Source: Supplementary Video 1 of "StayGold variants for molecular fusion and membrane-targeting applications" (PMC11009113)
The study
The authors start from StayGold, a green fluorescent protein that forms dimers, engineer tandem-dimer and monomer versions of it, and test them as tags in living cells.

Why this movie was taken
It is a test of chromophore maturation, which needs oxygen, in bacteria. E. coli JM109(DE3) colonies on one LB agar plate express StayGold (SG) or one of two variants engineered to be monomers, mStayGold (mSG) or mStayGold2 (mSG2). Printed labels mark six colonies of each. Colonies were grown overnight at 37 °C without oxygen; imaging began immediately after exposure to air, on a plate preheated to 37 °C. Greyscale shows green fluorescence (excitation 465–495 nm, emission 530–550 nm) of the whole dish. The paper does not explain the large shiny disc in the centre. The printed clock runs from 00:00:00 to 01:00:00, taken to be h:min:s; the frame interval is not stated. Scale bar 5 mm.

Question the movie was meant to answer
Does colony fluorescence change after exposure to air, on what time course, and does this differ among the three proteins?

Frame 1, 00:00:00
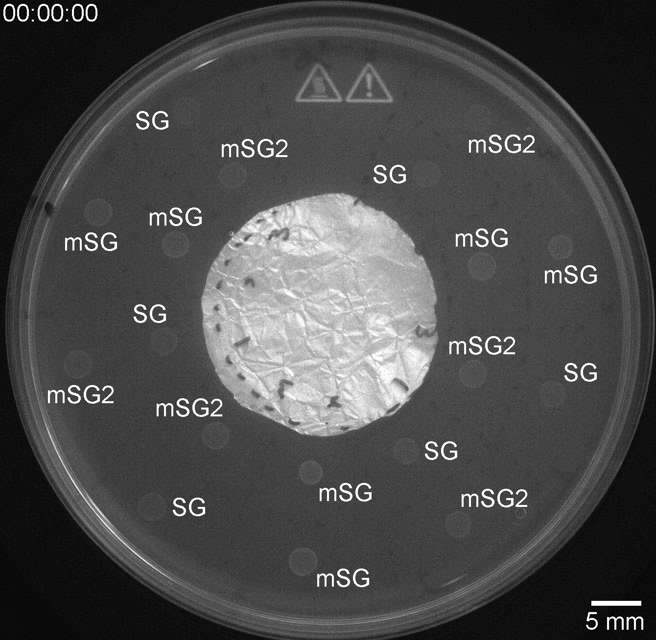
Each colony is a dense mound of E. coli, a facultative anaerobe that can grow without oxygen and keep making protein, but cannot finish making a fluorescent one. In GFP-like proteins generally, the chain folds into a barrel and three residues inside it cyclise, then molecular oxygen oxidises them into a conjugated chromophore, releasing hydrogen peroxide. Overnight anaerobic growth should therefore have filled these cells with folded but dark StayGold, mStayGold or mStayGold2. Air now starts that stalled step in all of them at nearly the same moment, so the rise in fluorescence should mainly report maturation speed, though new synthesis and oxygen diffusion into cell layers that are themselves respiring could also shape it.

At time zero the protein is essentially unmatured: the colonies, already grown to roughly 2–3 mm, are only slightly brighter than the agar, and a few, such as the uppermost StayGold and mStayGold2 colonies, are almost lost in it. Several mStayGold colonies look marginally clearer than StayGold ones. That may mean a little chromophore formed in the first moments of air or from trace oxygen, but cell autofluorescence, scattered light or differences in colony thickness could produce the same faint signal. The growth seen here shows that the bacteria multiplied without oxygen; it does not show how much dark protein each strain holds.

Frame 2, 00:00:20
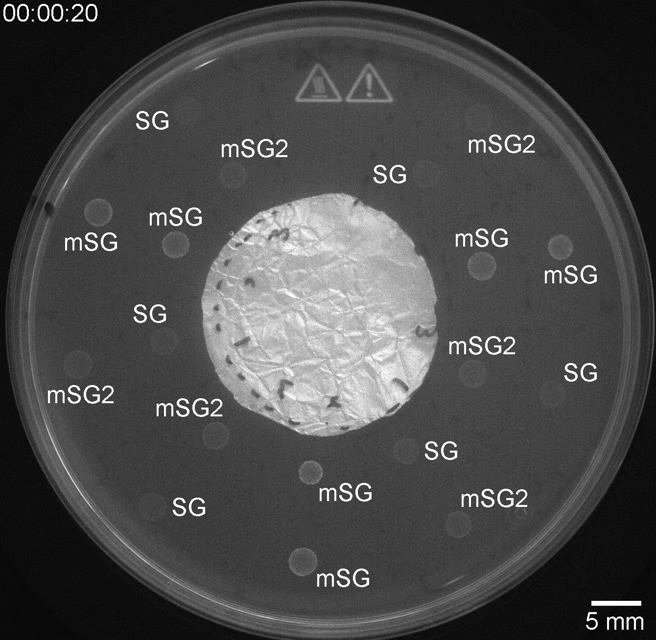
The mStayGold cells have begun oxidising their stored protein into working chromophore, and they have done so within 20 s of the first frame. All six mStayGold colonies, scattered around the plate, roughly double their signal above the agar. Making, folding and maturing new protein should take longer than this, so the signal most likely comes from barrels that folded overnight and were waiting only for oxygen. The StayGold colonies do not change, which argues against an effect of air common to all *E. coli*, such as reoxidation of autofluorescent flavins.

The mStayGold2 colonies look about as faint as before, but all six gain a trace, about a tenth of their signal. That hints that a few mStayGold2 barrels start at once too.

Several mStayGold colonies show a slightly brighter rim. Oxygen may reach the thin, actively growing edge most easily, but the colony's curved edge could also produce this optically.

The mStayGold lead fits faster maturation than StayGold, though a larger dark pool in those cells could also give it. How the other two proteins rise, and to what level, will help separate these.

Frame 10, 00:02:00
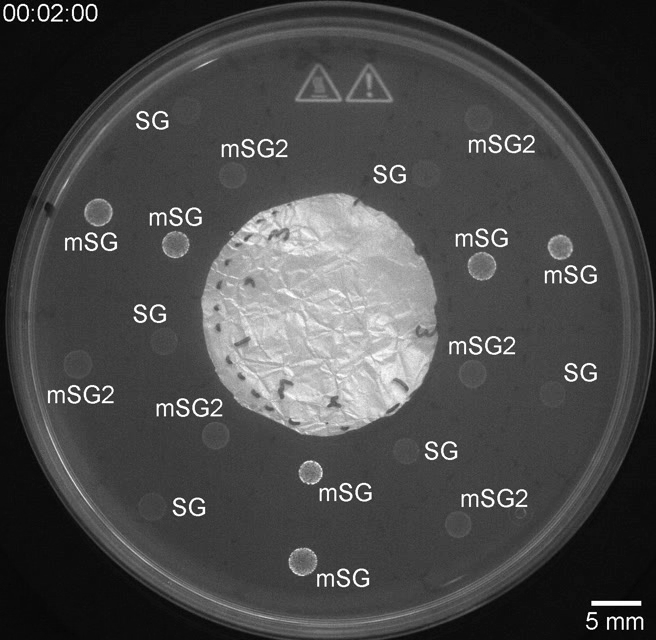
The mStayGold cells keep converting their stored dark protein into chromophore. All six colonies brighten to about five times their starting signal, gaining half as much in the second minute as in the first, and none visibly widens. The signal therefore comes from maturation in existing cells rather than from added ones.

The new fluorescence is uneven within each colony: a beaded rim now outshines a finely speckled interior. In models of other *E. coli* colonies, respiration confines oxygen to a thin layer under the air (PMC12106844), so cells at the edge and top probably mature their protein first while deeper ones wait. A smoothly curved edge alone would not explain the beads; patches of cells holding more protein might.

All six mStayGold2 colonies are now clearer, about 40% above their starting signal. Their gain slows on the same schedule as mStayGold's, but it is only about 7% as large. This looks like a small pool oxidising quickly, rather than a large pool lagging. StayGold colonies gain almost nothing. All the colonies share the same air and are of similar size, so oxygen supply alone is unlikely to set these differences; the protein and the amount of it stored probably do.

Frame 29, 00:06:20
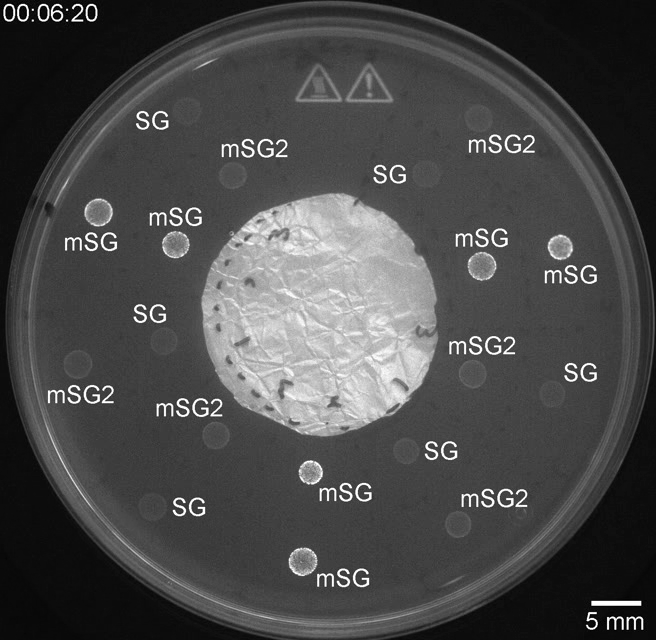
The mStayGold cells are still converting stored protein, and much of their signal arrives in these four minutes: all six colonies brighten by nearly another half. The rate falls steadily, with the remaining gain roughly halving every minute and a half, as expected when a fixed pool of dark barrels is being used up. The rim and interior brighten in about the same proportion and the beads stay in place. The pattern therefore belongs to fixed patches of cells, and no oxidation front is seen moving inward.

The mStayGold2 cells gain about a fifth and slow down in step with mStayGold. Two related proteins sharing one time course, but not one brightness, suggests similarly fast oxidation in both, with far fewer oxidisable barrels in the mStayGold2 cells.

The StayGold cells behave differently. All six colonies creep up by a small, nearly constant amount each minute, with little sign of a fast phase, and they stay fainter than mStayGold2. Several minutes of the same air have therefore not set off a burst of maturation in StayGold, which fits slow oxidation or a very small pool ready to oxidise.

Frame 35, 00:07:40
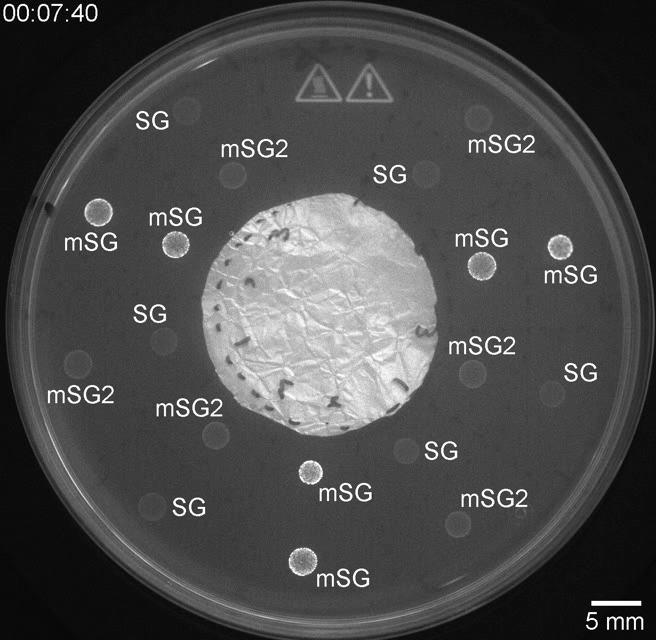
The mStayGold cells are near the end of their fast phase: all six colonies gain only about 3% over these 80 s, although the same length of time supplied most of the early burst. They seem to have oxidised most of the dark protein that air can readily reach. Their beaded rims and speckled interiors stay put, so deeper or less bright patches are not suddenly catching up. Some rim spots have reached the display limit, so further gain there would be hidden.

The mStayGold2 cells have also nearly stopped, at about an eighth to a sixth of the mStayGold signal. Their pool seems to be running out at the same time as mStayGold's, which favours a small amount of oxidisable protein over slow oxidation.

The StayGold colonies remain the faintest and gain no more than a trace. If these cells hold a large dark pool, its oxidation must take far longer than minutes. Eighty seconds is only a small part of an *E. coli* division cycle, so the steady colony size is expected.

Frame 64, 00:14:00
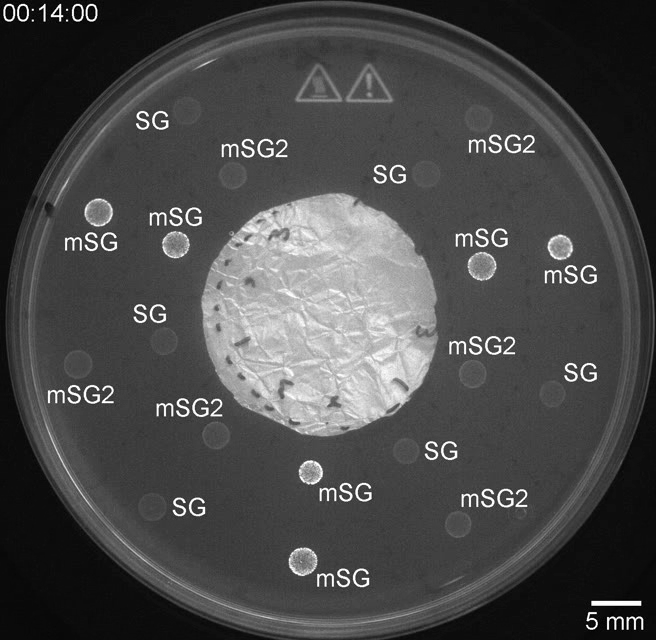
The mStayGold cells have passed from the fast phase into a slow one. All six colonies still gain about 6% over these six minutes, while none widens and the beaded rims and speckled interiors keep their pattern. A pool whose remainder halves every minute and a half would have added only about a third of that, so a second, slower source is contributing. It may be deeper cells that receive little oxygen while the layers above respire, slower-maturing molecules, or protein newly made in air. There is no sign of net bleaching.

The mStayGold2 cells level off as well, gaining about 5% and little of it late, so most of what they could oxidise quickly is already bright.

The StayGold cells keep creeping upward: all six colonies gain, by about a sixth of their faint signal, at the same small rate as before. The steady trickle fits slow oxidation or a little new protein. A rise in autofluorescence should appear in the other two strains too, yet mStayGold2 rises by less than half as much.

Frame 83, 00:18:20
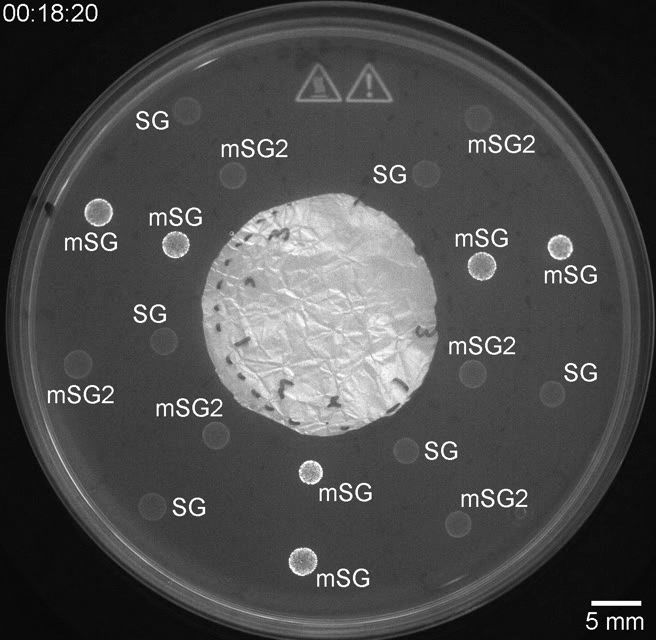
The mStayGold cells continue their slow gain: over these four minutes all six colonies brighten by about 4%, and their rims and speckles keep the same pattern. Colonies of different sizes and positions on the plate all behave this way, which points to something the cells share rather than to local conditions around one colony. The rate is no longer falling as it did in the burst, so a steady supply, such as new protein maturing as it is made, fits as well as leftover dark protein.

About 18 min in air is close to one division time for *E. coli* in rich liquid medium at 37 °C, yet no growth shows. Most cells in a crowded colony probably divide more slowly, and the edge may advance less than this whole-dish view can resolve.

All six StayGold colonies gain again, by about a sixth, slightly faster than before, while mStayGold2 barely changes. StayGold is therefore closing on mStayGold2, though it is still the fainter. Oxidation of a fixed pool should be fastest at first, so a rise that does not slow hints at more than simple oxidation of stored StayGold.

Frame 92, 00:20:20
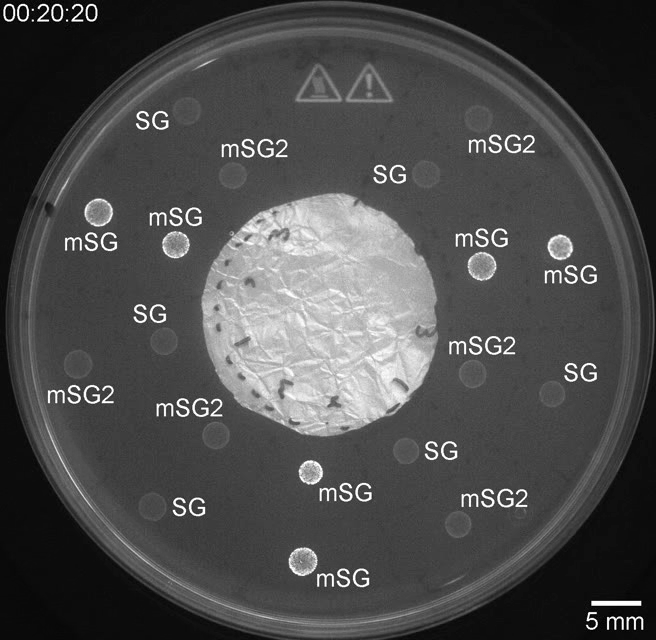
The StayGold cells go on gaining chromophore slowly: all six colonies rise, by about 8% over these two minutes. The mStayGold colonies add about 2% with the same rims and speckles, mStayGold2 does not measurably change, and no colony edge spreads.

The two dim strains have so far gained similar amounts, each roughly 8% of the mStayGold gain, but along different paths. mStayGold2 made nearly all of its gain in the first several minutes and then levelled off, as a small, fast-oxidising pool would. StayGold made little then and is gaining now. If StayGold cells held as much dark protein as the mStayGold cells, with similar brightness once mature, simple first-order oxidation would need a half-time of about three hours. That model, however, predicts the fastest gain at the start, which is not what these colonies show. Several slow steps in sequence, or protein newly made since air returned, would fit the delayed rise better.

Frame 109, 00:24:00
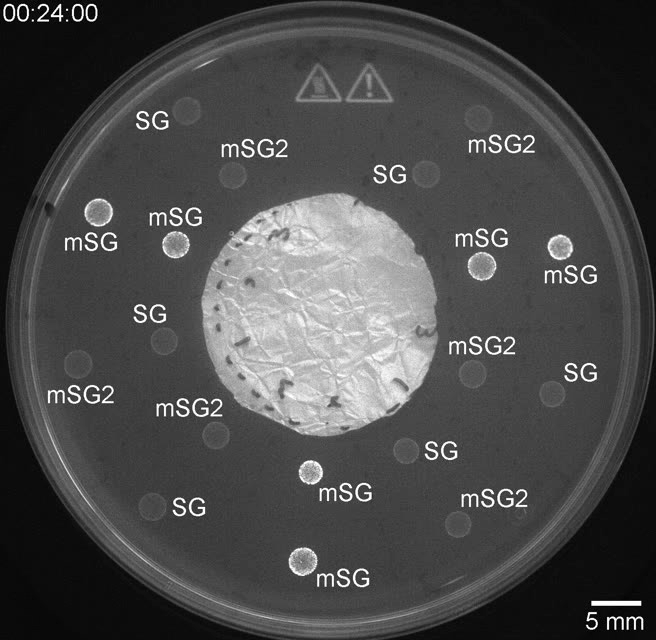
The StayGold cells have now caught up with mStayGold2: all six StayGold colonies brighten over these 3 min 40 s, by about an eighth in all, and the two strains are on average equally bright. mStayGold2 stays almost level, and the mStayGold cells gain only about 1% with the same rims and speckles, so their matured protein is not noticeably lost.

The crossing separates the two dim strains. StayGold is a dimer that has shown almost no fast phase. mStayGold2, like mStayGold, was engineered as a monomer and did show one, with much the same timing but a small size. The fast step therefore goes with the two monomers here, while the amount of protein ready to oxidise differs greatly between them. Being a monomer need not be the cause: another monomer, made by a single substitution in StayGold, matured no faster than StayGold itself (PMC11392804). Substitutions that change folding, cyclisation or oxygen access, or the survival of dark protein overnight, are more likely, and whole-colony brightness cannot distinguish these.

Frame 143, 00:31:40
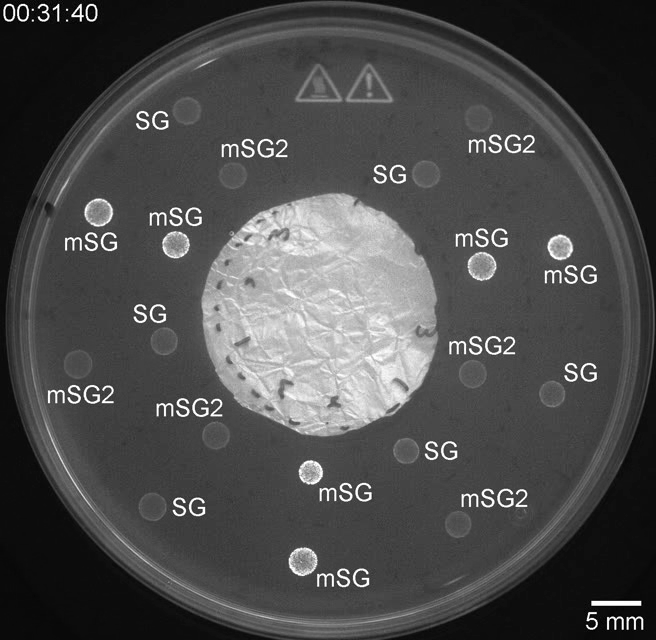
The StayGold cells clearly brighten. Over these seven and a half minutes all six colonies gain, by about a third on average, and as a group they now exceed mStayGold2, which gains under a tenth. The rise has also become faster than in the first quarter hour.

That shape matters. A stored pool oxidising in one step would slow with time, so the acceleration favours protein newly made since air returned, or a stored form that must pass through more than one slow step. Half an hour is long enough for *E. coli* to synthesise, fold and partly mature some protein. Rising autofluorescence is a poor explanation, because all strains should share it. The gain is larger at the rim than in the interior, as expected if well-aerated, well-fed edge cells supply most of it.

The mStayGold cells gain about 5% with unchanged rims and speckles, and no colony widens. On the display scale this is almost as much added signal as StayGold gains, although it is far harder to see on so bright a background. New synthesis at a similar rate in both strains could explain that.

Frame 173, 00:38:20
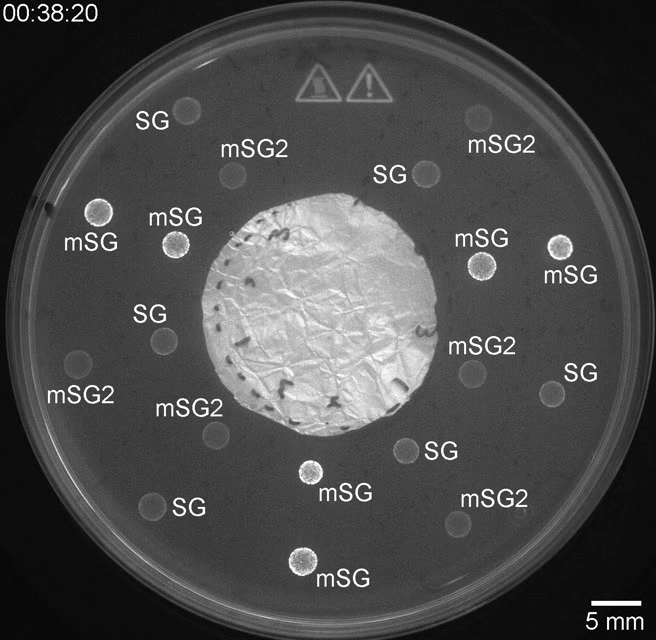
The StayGold cells keep gaining chromophore, by about a quarter over these nearly seven minutes and in all six colonies. They are now clearly brighter than mStayGold2 colonies, which gain only about 4%. The difference confirms that rising autofluorescence is not the cause, since both strains share the same host cells and air.

The faint edge outline of the StayGold colonies is growing faster than their interior. Edge cells have the best access to both oxygen and nutrients, so this fits either stored barrels maturing where oxygen is plentiful or new protein made where growth is possible. The rate is still not slowing, which is hard to reconcile with a fixed pool oxidising in a single step.

The mStayGold cells gain about 2% with unchanged rims and speckles. No colony widens measurably, so added cells are unlikely to explain the StayGold gain.

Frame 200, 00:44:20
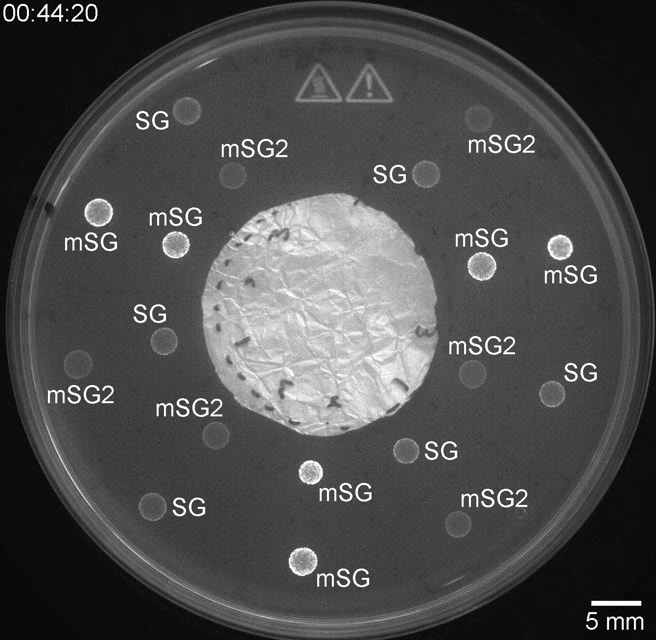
The StayGold cells go on gaining chromophore, again by about a quarter over these six minutes and in every colony, and slightly faster than before. The edge outline becomes clearer and looks beaded, like the mStayGold rim. This fits fluorescent protein in well-aerated edge cells better than scatter from a smooth curved edge, which would have been present from the start. mStayGold2 colonies show a weaker outline and gain about 5%.

After 44 min in air, StayGold colonies have reached a little under a third of the mStayGold signal. If the two strains had stored similar amounts of dark protein, one-step oxidation could give that level with a half-time of between one and two hours, but it would have slowed by now rather than sped up. New synthesis followed by slow maturation, or a sequence of slow steps in stored protein, fits the curve better. The movie cannot choose between them.

The mStayGold cells gain about 4% and no colony widens, so neither growth nor net bleaching is evident.

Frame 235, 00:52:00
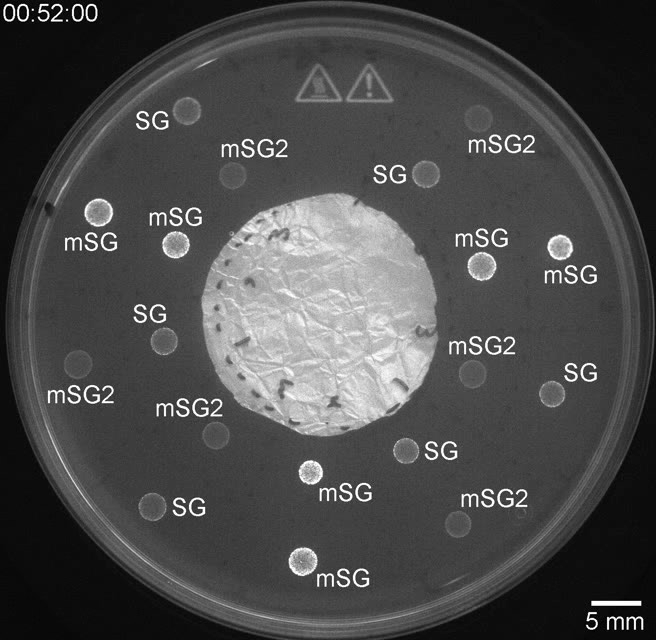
The StayGold cells still gain chromophore, by about a fifth over these nearly eight minutes and in all six colonies, with no slowing. Their thin rim is now distinctly beaded over a weaker interior, resembling a faint version of the mStayGold pattern. Cells in the same kinds of places are becoming bright in both strains, as expected if edge cells hold more protein or get more oxygen. New synthesis in well-fed edge cells would look similar, so the rim does not decide between stored and new protein.

mStayGold2 colonies gain only about 3%. If its cells are also making new protein in air, little of it is becoming fluorescent, so poor folding, low expression or slow maturation would have to explain the deficit.

The mStayGold cells gain about 2% and keep their pattern, and no colony widens measurably. StayGold has now reached about a third of the mStayGold signal, so the gap between them is narrowing, though it remains wide.

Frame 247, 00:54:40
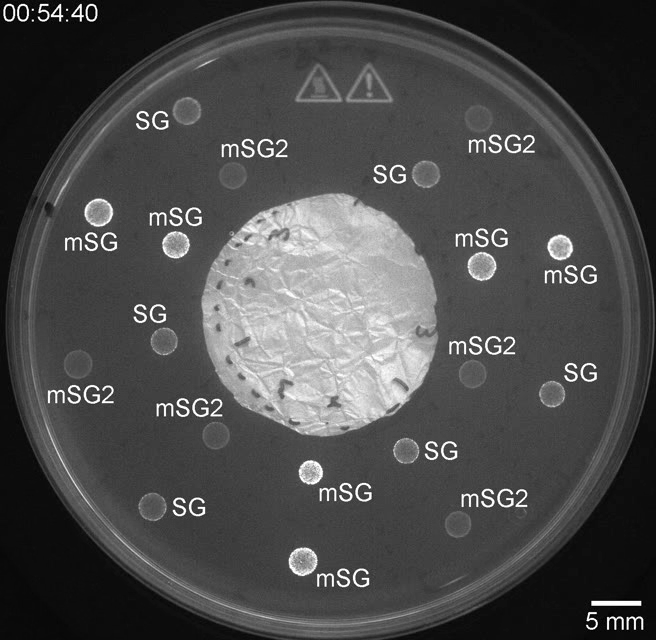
The StayGold cells continue to brighten, by about 7% in only 2 min 40 s and in every colony, with the same thin beaded rim. mStayGold cells add about 1–2% and mStayGold2 cells about 4%, with unchanged patterns, and no colony widens.

The order among the strains is holding: mStayGold well ahead, then StayGold, then mStayGold2. StayGold's lead over mStayGold2 is now about twofold and appears in colonies all around the plate, so it belongs to the proteins or how much of each the cells hold, rather than to local lighting or aeration. It still does not tell whether StayGold cells are oxidising stored protein late or making more new protein than mStayGold2 cells.

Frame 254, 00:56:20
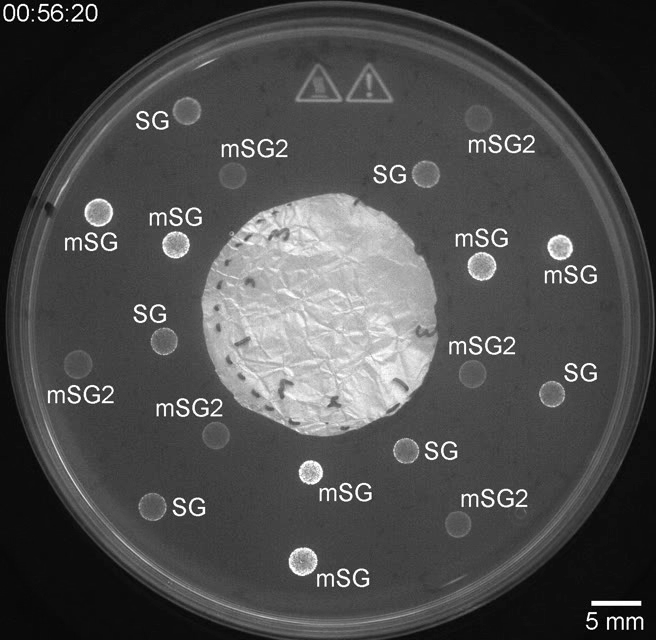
The StayGold cells still gain, by about 5% over these 100 s and in all six colonies, keeping their thin beaded rim. The mStayGold cells rise by about 1% and mStayGold2 by about 2%, both with the same patterns. These last two steps are close to the frame-to-frame flicker, but they continue the slow trend.

The mStayGold signal has not fallen at any stage since its burst, which suggests that the finished protein is stable in these cells: neither breakdown nor dilution by growth outweighs the slow gain. Repeated illumination has not visibly dimmed it either, which fits the high photostability known for StayGold proteins (PMC9287174), although the light dose here is not given and may be low.

For StayGold, the gain is secure but its source is not. Blocking protein synthesis at the moment of air exposure would test it: stored barrels should still brighten, whereas a gain from new protein should disappear.

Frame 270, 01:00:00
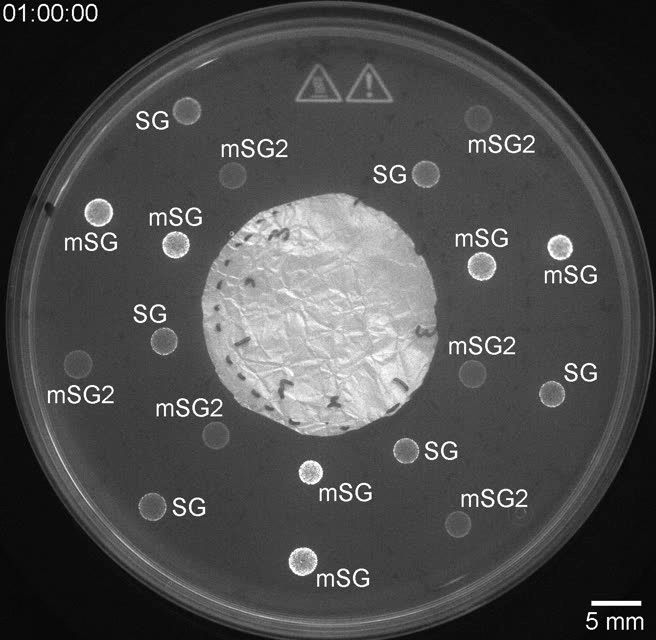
The StayGold cells are still brightening as the hour ends, by about 7% over these last 3 min 40 s and in all six colonies, with the same thin beaded rim. The mStayGold and mStayGold2 cells gain about 1% or less, and no colony widens measurably.

After an hour in air, the three proteins differ in both course and level. mStayGold rose in a burst with a half-time near 1.4 min, as expected if barrels folded overnight needed only oxygen, and then gained slowly, by about a third more after 7:40. mStayGold2 showed a burst of similar timing but only about 7% of the size, then a very slow rise to about a sixth of the mStayGold signal. StayGold had little or no burst; it crept up from the first minutes, accelerated, passed mStayGold2 at about 24 min and ends near two fifths of mStayGold. Neither dim strain catches up within the hour, but StayGold has not finished.

Faster oxidation explains mStayGold's lead over StayGold well, provided StayGold cells stored a comparable pool; the deficit of mStayGold2 looks more like a small pool than a slow step. Measuring total protein in each strain, for example by immunoblot, and following the colonies until they level off would test both.

